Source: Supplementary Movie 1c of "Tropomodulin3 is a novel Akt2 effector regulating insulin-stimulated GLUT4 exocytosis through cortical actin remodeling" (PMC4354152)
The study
The authors use 3T3-L1 adipocytes (mouse fat cells differentiated in culture) to study how insulin signalling, through the kinase Akt2 and the actin-capping protein Tropomodulin 3, relates to the actin cytoskeleton and to delivery of the glucose transporter GLUT4 to the cell surface.

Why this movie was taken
It is a drug-treatment comparison for the live actin imaging. The cell is labelled "Scr", the control group (presumably scrambled shRNA, no knockdown). It expresses Lifeact-tdTomato (red), a marker of filamentous actin, and is treated with Latrunculin B, an actin inhibitor; the dose and the moment of addition relative to the first frame are not stated. Insulin is not listed for this movie; the same cell is given insulin in the next one. Single panel, live TIRF microscopy, which lights only about the lowest 200 nm of the cell next to the coverslip. Stated as one image every 15 s for 30 min; the file repeats many frames. No clock or scale bar in the frames shown.

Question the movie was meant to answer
Does the Lifeact-tdTomato signal near the bottom membrane change during Latrunculin B treatment, and if so how and where, at the cell edge or in the interior?

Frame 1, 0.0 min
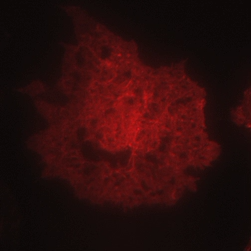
This adipocyte maintains a thin cortical actin mesh under its plasma membrane, and Lifeact-tdTomato reports the part of it lying within about 200 nm of the coverslip. Cortical filaments normally turn over continuously, adding monomers at their barbed ends and losing them at their pointed ends, which Tropomodulin caps. In fat cells, work elsewhere shows that insulin remodels this cortex and that intact actin dynamics support GLUT4 vesicle delivery to the surface. Latrunculin B binds actin monomers and keeps them from polymerising, so filaments that turn over fastest should be lost first, while stable bundles should last longer. The movie therefore tests how much of the basal network depends on ongoing assembly.

Here the network is still well organised: a fine meshwork spans the cell's footprint, densest at the centre, with short bundles within it and a few thin strands crossing a dark gap below the centre. The cell is well spread, with pointed, probably adherent projections and only patchy enrichment at its edge. The dark holes are probably where lipid droplets exclude actin or the membrane lifts out of the TIRF field. Diffuse haze may include Lifeact that is unbound or bound to monomers. If the drug is already present, it has not yet dismantled the network.

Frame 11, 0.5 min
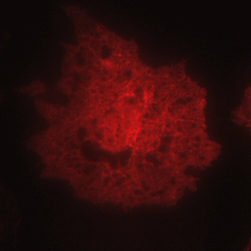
The adipocyte is remodelling single strands of its basal actin while the mesh as a whole holds. A fine strand running from the interior toward the right-hand edge becomes more continuous over these 30 s. The two thin strands bridging the dark gap below the centre lose a little contrast but both stay continuous, so the cell has not lost this link. Small changes of this kind suggest ordinary turnover, with filaments assembling, sliding or being bundled by myosin, although strands could also have moved slightly in depth through the TIRF field. They give no sign yet of Latrunculin B action.

Lifeact-tdTomato rises by about 14%, but by nearly the same factor in the centre, the outer interior, the edge and even the dark gap. A rise this even is better explained by illumination or focus than by added F-actin, which should appear in particular structures. The footprint and pointed projections stay put, so adhesion and spreading are not yet visibly compromised.

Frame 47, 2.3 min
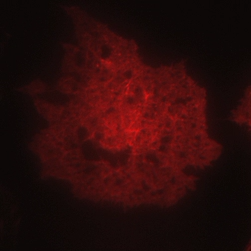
The adipocyte is gathering some interior actin into tighter structures while its basal signal dims as a whole. Above the centre a short bundle becomes more distinct, the broad patch beside it condenses into a compact focus with short arms, and a short crosswise strand sharpens near the middle. Myosin drawing existing filaments together, or local bundling, would produce condensation of this kind; early Latrunculin B action, in which fast-turnover mesh is not replaced while bundles persist, remains a possible reading.

Lifeact-tdTomato falls by about 11%, and by similar factors in the centre, the outer interior and the dark gap, reversing the earlier rise. Such an even fall says more about illumination, focus or bleaching than about where actin is lost, and none of these would produce the local condensation.

At the right-hand edge the small bright accumulations fade further than the rest of the cell, and the strand leading there loses continuity, so its earlier gain was transient. The outline and pointed projections barely move, suggesting that adhesions still hold the cell spread.

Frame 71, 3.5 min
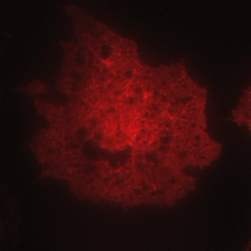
The adipocyte is still rebuilding its basal actin, and individual structures turn over within about a minute. Of the two strands bridging the dark gap, the left one disappears by about 3.0 min, while the right one stays and stands out more clearly. The short crosswise strand near the middle fades while an oblique bundle beside it strengthens, and another short bundle sharpens to its right. The focus above the centre loses its arms and becomes more compact, consistent with myosin contraction or loss of its outer filaments. Near the upper right edge, a short strand emerges, so remodelling is not confined to the interior. Such gains probably reflect bundling or residual assembly, implying the drug is absent, recent or only partly effective.

Lifeact-tdTomato recovers by about 10% in every region, including the dark gap. That even reversal weakens my reading of the earlier dimming as Latrunculin B action, and also bleaching as its main cause; illumination or focus could move the signal both ways. The outline holds and the interior mesh stays dense, so there is no progressive collapse.

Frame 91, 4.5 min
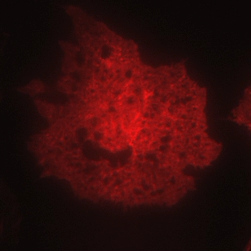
The adipocyte rebuilds an interior actin focus rather than simply losing it. The compact focus above the centre weakens by about 4.0 min, then returns brighter and branched by 4.5 min, suggesting renewed bundling, myosin gathering or residual assembly. Its earlier compaction therefore did not last, and the strand that had emerged near the upper right edge fades. Loss and return of one structure within a minute shows that filaments are still being assembled or rearranged there, which argues against a complete Latrunculin B block at this time.

Lifeact-tdTomato keeps rising, by about 14%, and by the same factor in the centre, the periphery and the dark gap. Fine strands gain no more than the background between them, so the rise is not evidence of more F-actin; illumination or focus explains an even change best. The footprint and projections hold, arguing against drug-driven collapse so far.

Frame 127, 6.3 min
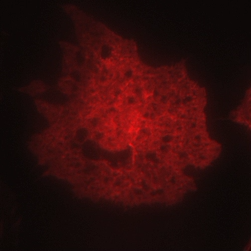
The adipocyte consolidates actin at the rim of the dark gap while a neighbouring bundle comes apart. The remaining strand down the gap's right side becomes steadily narrower and more distinct, reaching its greatest contrast at about 6.3 min. It probably strengthens by bundling or myosin-driven alignment of existing filaments, perhaps under tension around a lipid droplet or lifted membrane. The oblique bundle running up from the gap's right-hand tip breaks into patches, while the branched focus above the centre keeps nearly the same brightness relative to its surroundings, so its rebuilding has so far lasted.

Lifeact-tdTomato falls by about 9% in all regions, undoing most of the 4.5 min rise. A fall this even does not show where filaments are lost, and bleaching, illumination or focus could cause it, but none of these would strengthen one strand against its surroundings. The mesh, outline and pointed projections persist, so the cortex has not collapsed, and one consolidating strand is not by itself a sign of Latrunculin B.

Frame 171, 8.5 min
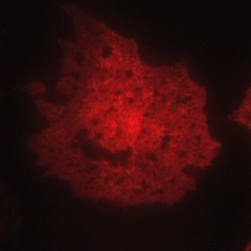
The adipocyte loosens the strand beside the dark gap, so the consolidation at 6.3 min did not last. The strand weakens between about 6.7 and 7.5 min and continues as a fainter remnant to 8.5 min, while the compact focus at its upper end persists until about 8.2 min before weakening. Partial disassembly, release of tension or movement out of the TIRF field could each explain this. Longer survival of the focus would fit denser, more cross-linked actin.

Lifeact-tdTomato rises by about 8 to 11% across the interior, with little gain at the left and upper edges. This second recovery argues against bleaching as the dominant change, but closer membrane contact or focus could explain it without new F-actin. Meanwhile a fine oblique strand appears in the upper left interior, and small puncta become distinct beside the large upper hole. Latrunculin can leave or produce actin clusters in other cells, but these are few and the surrounding mesh remains. The outline and projections hold, so cortical collapse is still not evident.

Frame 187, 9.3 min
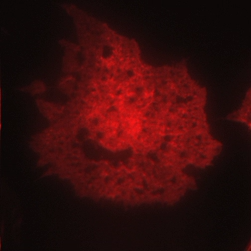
The adipocyte loses fine basal strands while assembling or aligning a new one nearby, so its actin is still being rearranged rather than uniformly lost. Two thin strands running rightward from the bright centre fade by about 9.1 min. Just below them, a short strand lengthens toward the right-hand edge from about 8.9 min and is most continuous at 9.3 min. Residual polymerisation, filament sliding or myosin-driven alignment could each produce it. The last actin link at the right tip of the dark gap also disappears, completing the loss that began before 8.5 min.

Lifeact-tdTomato rises by 4 to 11% throughout the cell, including the outer interior and the dark gap, and the mesh becomes less sharply resolved. Illumination or a slight focus change may therefore contribute more than new F-actin. The puncta beside the large upper hole blend into this brighter background, weakening any reading of them as stable Latrunculin B remnants. The footprint and projections hold, with no cortical collapse.

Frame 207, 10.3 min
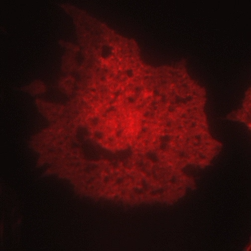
The adipocyte loses the strand it had just built toward the right-hand edge, while a denser interior focus survives. That strand is already weaker by 9.7 min and no longer continuous by 10.3 min, so it lasted only a minute or two. The bridge between two dark holes at its inner end also disappears, and the holes merge into one larger gap. The oblique strand below the focus right of centre fades late in the interval, yet the focus itself stays bright and compact. Loss of thin links beside a persistent dense patch fits filaments that are not being replaced while cross-linked actin resists. Ordinary turnover could do the same, and earlier strands came and went similarly.

Lifeact-tdTomato also falls by about 7% in every region, reversing most of the 9.3 min rise. Since such even falls have reversed twice, this one is not evidence for Latrunculin B action. The mesh and pointed projections persist, so the cortex and its adhesions still hold.

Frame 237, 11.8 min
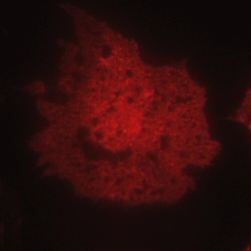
The adipocyte is losing fine basal strands, and its interior actin looks more speckled and less strand-like. In the outer right interior, the area occupied by short linear actin features has roughly halved compared with the first ten minutes, and strands right of centre also thin out. This loss remains when overall brightness is factored out. The focus right of centre, which had outlasted its neighbouring strand, dims and loosens after about 11.0 min. A small punctum becomes distinct in the lower centre by about 11.1 min and strengthens relative to its surroundings, which bleaching alone would not produce.

Loss of linking filaments with short, dense remnants left behind is what Latrunculin B would be expected to cause, probably with myosin clustering the remnants. A slight focus shift could also blur thin strands, and earlier puncta did not last, so this remains tentative. The accompanying 9 to 14% fall in Lifeact-tdTomato is nearly even across the cell and is shared by the neighbour, so it adds little.

At the edge, the thin left-hand projection and the right-hand tip become fainter and blunter, as does the neighbouring cell's tip. This could be an early shared drug response or a focus change, but the overall footprint holds, so there is no cortical collapse.

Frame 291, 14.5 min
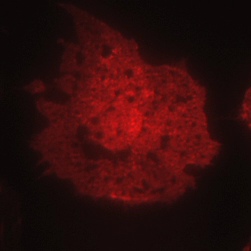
The adipocyte is now building up actin at one stretch of its edge, the first clear peripheral gain in this movie. Lifeact-tdTomato concentrates into a narrow band along the lower margin from about 13.2 min, strengthening through 14.5 min while that margin barely moves. The band probably forms by actomyosin contraction gathering existing cortical filaments, or by local assembly if Latrunculin B leaves enough free monomer. Closer membrane contact there could add to it. A finer line also appears along the upper right margin. On the lower left, the margin instead draws in between two pointed projections and deepens a small notch, which suggests local contraction between adhesions that still hold.

The bright central patch gains slightly more than the rest of the cell, and actin clusters brighten above it, so the dimming at 11.8 min again did not last; long strands, however, do not return. The lower-central punctum is lost in this brighter mesh, so I no longer count it as a stable remnant. The projections sharpen again, suggesting focus caused their earlier blunting. The neighbouring cell's tip draws back after about 13.2 min, leaving a faint thread, probably a retraction fibre; contraction or weakened protrusion could explain it.

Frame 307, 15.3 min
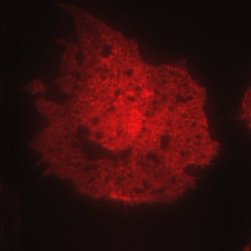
The adipocyte narrows its new edge band to one part of the lower margin while two interior actin clusters become better defined. The clusters above the centre sharpen from about 15.1 min, and the small dark hole beneath them shrinks and flattens while another to its left sharpens, so the membrane or a lipid droplet may be shifting locally as the mesh rearranges. Local bundling or assembly could build the clusters.

Lifeact-tdTomato climbs by about 15% in under a minute, mostly in the last two images, but by nearly the same factor in the centre, the outer interior, the edge and the dark gap. Such an even rise points to illumination or focus rather than actin added to the centre.

Along the lower margin, the band's right-hand stretch weakens while its left end stays bright. Contraction toward that end or loss of the less cross-linked part could explain this; the margin itself does not retract. The projections and the neighbour's thin thread persist. Short linear strands in the outer right interior remain about half as abundant as in the first ten minutes, so this brightening has not restored them.

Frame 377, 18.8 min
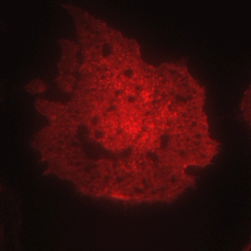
The adipocyte is shifting basal actin away from its smooth central patch and into the mesh to the right. From about 17.0 min, Lifeact-tdTomato strengthens in granular clusters right of centre, and short oblique strands become distinct between the central patch and the neighbouring dark hole, clearest at about 18.2 min. Meanwhile the centre's broad bright zone contracts and turns speckled, and the mesh around the large upper hole dims by 18.8 min. Opposite changes in adjacent regions argue against bleaching or a uniform focus shift as the whole cause. Myosin-driven alignment, local assembly or closer contact under that region could each produce the gain.

The small hole flattened at 15.3 min is round again, so that deformation was reversible. The lower edge band persists, now for about five minutes, outlasting most interior strands, as expected of denser, cross-linked actin. A second edge accumulation appears late at the notch beside the right-hand tip. The left-hand fragment of the footprint loses its thin tip and rounds, perhaps through weakened adhesion or lost filaments.

The neighbouring cell keeps withdrawing, and its tip loses its bright actin, the largest edge movement in view; a drug shared by both cells could explain it. Speckling fits Latrunculin B, but the renewed strands do not indicate progressive collapse here.

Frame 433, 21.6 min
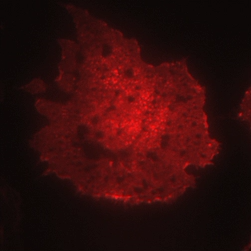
The adipocyte is converting its continuous basal mesh into separate actin puncta while actin concentrates along its edge, the clearest candidate Latrunculin B response so far. From about 19.8 min the granular clusters and oblique strands right of centre break into discrete dots, which multiply and sharpen through 21.6 min and also appear beside the large upper hole. The mesh between the dots and the right margin smooths, and its last short linear strands almost vanish by about 20 min. Probably, fast-turnover filaments are not being replaced, leaving short, cross-linked remnants that myosin may cluster.

At the edge, the lower band brightens and extends rightward as beads, and the right margin, the notch beside the right-hand tip and a left-hand notch gain Lifeact-tdTomato. Actomyosin contraction or slower turnover could retain actin there. The neighbour, having withdrawn, spreads back slightly and its edge gains bright spots too, which fits shared drug exposure. Sharper focus could contribute, but would not easily explain smoothing of the intervening mesh.

The footprint holds, so adhesions still resist retraction. The left-hand fragment's thin tip is visible again, so its loss at 18.8 min was not lasting.

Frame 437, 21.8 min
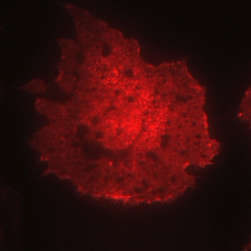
The adipocyte keeps its punctate basal actin over this single 15 s step, so the pattern described at 21.6 min is not a one-frame fluctuation. The same dots right of centre and beside the large upper hole stay in place, as expected of short, cross-linked or membrane-anchored remnants rather than freely diffusing probe.

Lifeact-tdTomato jumps by about 14%, but by the same factor in the centre, the outer interior, the edge, the dark gap and even the neighbouring cell. A change shared by two cells points to illumination or focus, so it reports neither filament assembly nor probe released from monomers by Latrunculin B. The lower edge band keeps its position and brightens only in step with the rest of the cell, and the footprint does not retract, so peripheral actin and adhesions still hold.

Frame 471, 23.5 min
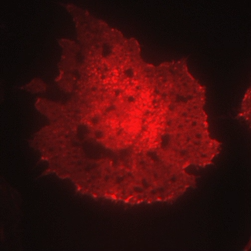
The adipocyte is now breaking its lower edge band into pieces while its punctate interior persists, so the actin that had best resisted loss is being reorganised too. The nearly continuous band resolves stepwise into short, slanted segments and beads, most clearly from about 22.6 min, while the margin stays put. Failure to replace linking filaments under Latrunculin B, with myosin pulling the remnants together, could produce this; ordinary contractile clustering remains possible. The accumulation at the notch beside the right-hand tip and the small focus below the dark gap also weaken.

In the interior, Lifeact-tdTomato rises by about 8 to 12% where the dots lie but only about 4% in the outer interior, a modest real gain of actin or probe in the punctate zone. The dots right of centre persist; some look merged at 23.5 min, but they are then close to the brightest level the recording can show, which flattens the contrast between them. No long strands return, so mesh rebuilding is not evident. The neighbour's edge also becomes more spotted, consistent with shared exposure. The footprint and projections largely hold, indicating that adhesion outlasts this fragmentation.

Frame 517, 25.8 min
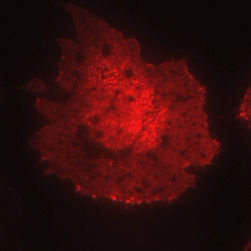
The adipocyte is completing the breakup of its lower edge band, whose slanted segments shorten into separate, roughly round puncta, mostly after about 24.6 min, while the margin stays put. Segments that round up in place suggest that connecting filaments are lost without replacement, leaving cross-linked remnants that myosin may compact. Actin along the right margin also fades to a thinner, less beaded line, so the edge gain of 21.6 min is being lost.

In the interior, dots right of centre and beside the large upper hole separate clearly again as overall brightness drops below the recording's ceiling, so they had persisted at 23.5 min rather than fused. Lifeact-tdTomato falls everywhere, by about 14% in the outer interior and slightly less among the dots; bleaching, illumination or focus could contribute to that. The small focus below the dark gap, which I had called weakening, recovers contrast as a compact hook. The dots now hold position better: about seven in ten of the brightest are in the same place a minute later, against about six in ten before 20 min. Slower turnover with punctation sustained for several minutes makes Latrunculin B action the most likely reading, though the footprint and projections hold, so adhesion has not failed.

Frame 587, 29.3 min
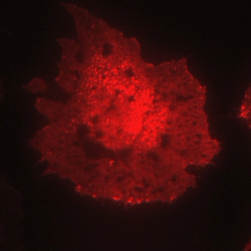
The adipocyte has settled into a punctate actin state: interior dots right of centre and beside the large upper hole persist without long strands returning. About six in ten of the brightest dots are now in the same place four minutes later, compared with about four in ten during the first 20 min. Longer-lived dots without regrowth of linking strands fit Latrunculin B limiting new assembly while short, cross-linked remnants survive.

Between 28.7 and 29.3 min Lifeact-tdTomato rises by about 14%, evenly across the centre, outer interior, edge and dark gap. The centre looks as if its dots have filled in only because it reaches the brightest level the recording can show. An even jump points to illumination or focus, not to mesh rebuilding or probe released into the centre.

At the edge, the adipocyte keeps separate puncta along the lower margin but loses actin at the left-hand notch relative to the rest of the cell, a local change that bleaching or illumination would not give. The footprint still holds, so adhesion outlasts this reorganisation. The left-hand fragment rounds again, but its earlier rounding reversed, so it does not show lasting detachment.

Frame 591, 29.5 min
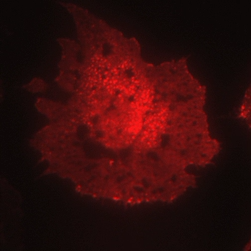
The adipocyte keeps its punctate actin state while its whole image dims in a single imaging step. Lifeact-tdTomato falls by about 12%, by the same factor in the centre, the outer interior, the edge and the dark gap, and nearly as much in the neighbouring cell. The central patch then drops below the recording's brightest level, and dots right of centre and beside the large upper hole stand out again exactly where they were. Their reappearance in place indicates that the earlier brightness had masked them, so the rise at 29.3 min was not mesh rebuilding. A fall shared by two cells reflects illumination or focus rather than filament loss.

The puncta along the lower margin and the hook below the dark gap stay put, and no linking strands return. This remains consistent with Latrunculin B limiting assembly while short, cross-linked remnants persist. The footprint and projections do not retract, so adhesion still holds.

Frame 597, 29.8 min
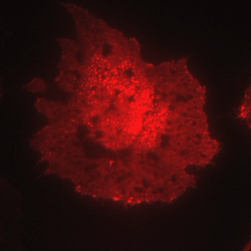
The adipocyte stays in the same punctate actin state, and nothing in its organisation changes over this step. Lifeact-tdTomato rises by about 10% in every region, and the dots right of centre merge to the eye only because the patch again approaches the brightest level the recording can show. The dots beside the large upper hole, the hook below the dark gap and the beads along the lower margin stay in place. The signal has now gone up, down and up in quick succession across the whole cell, so I would treat these changes as fluctuation in illumination or focus rather than filament gain or loss.

The lasting change so far is in organisation more than total signal: interior strands and mesh give way to puncta, and the edge band that formed later breaks into beads. This fits Latrunculin B blocking filament replacement, though the time of drug addition is unknown and the link remains an inference. The footprint holds, so adhesion has outlasted the reorganisation.

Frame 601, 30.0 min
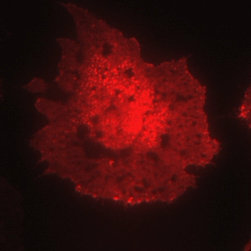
The adipocyte keeps its punctate basal actin through this last 15 s step. The dots beside the large upper hole, the hook below the dark gap and the beads along the lower margin all stay in place, and no linking strands appear. Lifeact-tdTomato rises by a further 4%, evenly across the cell and its edge, so the step adds no sign of assembly or loss at any one place. The smooth central patch looks wider because more of it reaches the brightest level the recording can show. Individual beads along the lower margin flicker slightly up or down without a common trend, so the edge is neither losing nor gaining actin detectably.

The outline and projections do not retract, so the cell remains adherent despite its reorganised actin. Latrunculin B remains the probable cause of the lasting shift from strands and mesh to long-lived puncta.

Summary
The adipocyte's basal cortex is an actin mesh maintained by continuous filament turnover. Latrunculin B sequesters monomers, so mesh that is not replaced should disappear before dense, cross-linked or anchored actin. At 0.0 min the cell has a fine mesh with short bundles and strands bridging a dark gap. Until about 9 min individual strands appear and vanish within minutes, such as the one beside the gap at 6.3 min. Strand loss comes first: in the outer right interior short linear features roughly halve from about 10 min and almost vanish after 20 min. By 14.5 min actin gathers along the lower margin. Granules form right of centre from about 17 min and become discrete puncta from about 19.8 min, clear at 23.5 min; the edge band, by then longer, breaks into segments and then rounded beads by about 25.8 min. The puncta are long-lived. The footprint shrinks only about 2%, so adhesion outlasts the reorganisation, although a neighbouring cell withdraws between about 13 and 19 min. Overall brightness rises and falls by 5 to 15% almost equally everywhere, which reports illumination or focus rather than actin.

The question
The movie answers partly. Lifeact-tdTomato clearly changes, mainly in organisation. In the interior, strands and mesh (0.0, 6.3 min) become puncta in the central and upper region (23.5, 30.0 min), while the outer right interior becomes smooth. At the edge, actin first accumulates as a band (14.5 min), extends along the margin, then fragments into beads (23.5, 30.0 min). Total signal does not simply fall: every interior region ends brighter than it began, the punctate zones most, about 1.8-fold against about 1.3-fold in the outer interior.

Puncta alone do not identify the drug, because the untreated basal cell of the same study (Movie 1a) has them from its first frame. Slower turnover is the better sign. Of the brightest spots, about 40% are still in place four minutes later during the first 20 min here, as in that basal cell, rising to about 60% at the end. In the same cell refocused and given insulin (Movie 1d) this reaches about 70 to 85%, whereas basal and insulin-treated control cells stay near 30 to 45%. Brighter spots are also easier to re-find, so part of the rise could be technical. Dose, addition time and a vehicle control are still missing, so the drug remains the probable cause, not a proven one.

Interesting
First, puncta concentrate in the central and upper interior. In HeLa cells, latrunculin A removed small cortical clusters within 1 to 2 min, and larger ones appeared after about 10 min, but not in NRK cells [PMC5708734]. The puncta here could be such late clusters, or actin anchored at caveolae or clathrin sites. I am confident of the pattern, but unsure of its identity. Two-colour TIRF with myosin II, filamin A, caveolin-1 or clathrin, plus phalloidin after fixation, would test this.

Second, the edge gains actin before its band fragments, without retraction of that margin. Contraction may gather cortical filaments that are then left as adhesion-linked remnants. I am confident of the sequence, moderately so of a role for contraction. Imaging paxillin and myosin light chain, with and without blebbistatin, would test it.

Third, the cell ends brighter while its strands are lost. Illumination drift, closer membrane contact or Lifeact on released monomers, for which it has high affinity [PMC7717565], could each contribute; confidence is low. The smooth central patch near the end is mainly the display reaching its brightest level. A membrane marker, unscaled raw intensities and F-tractin or phalloidin as an independent filament probe would separate these.

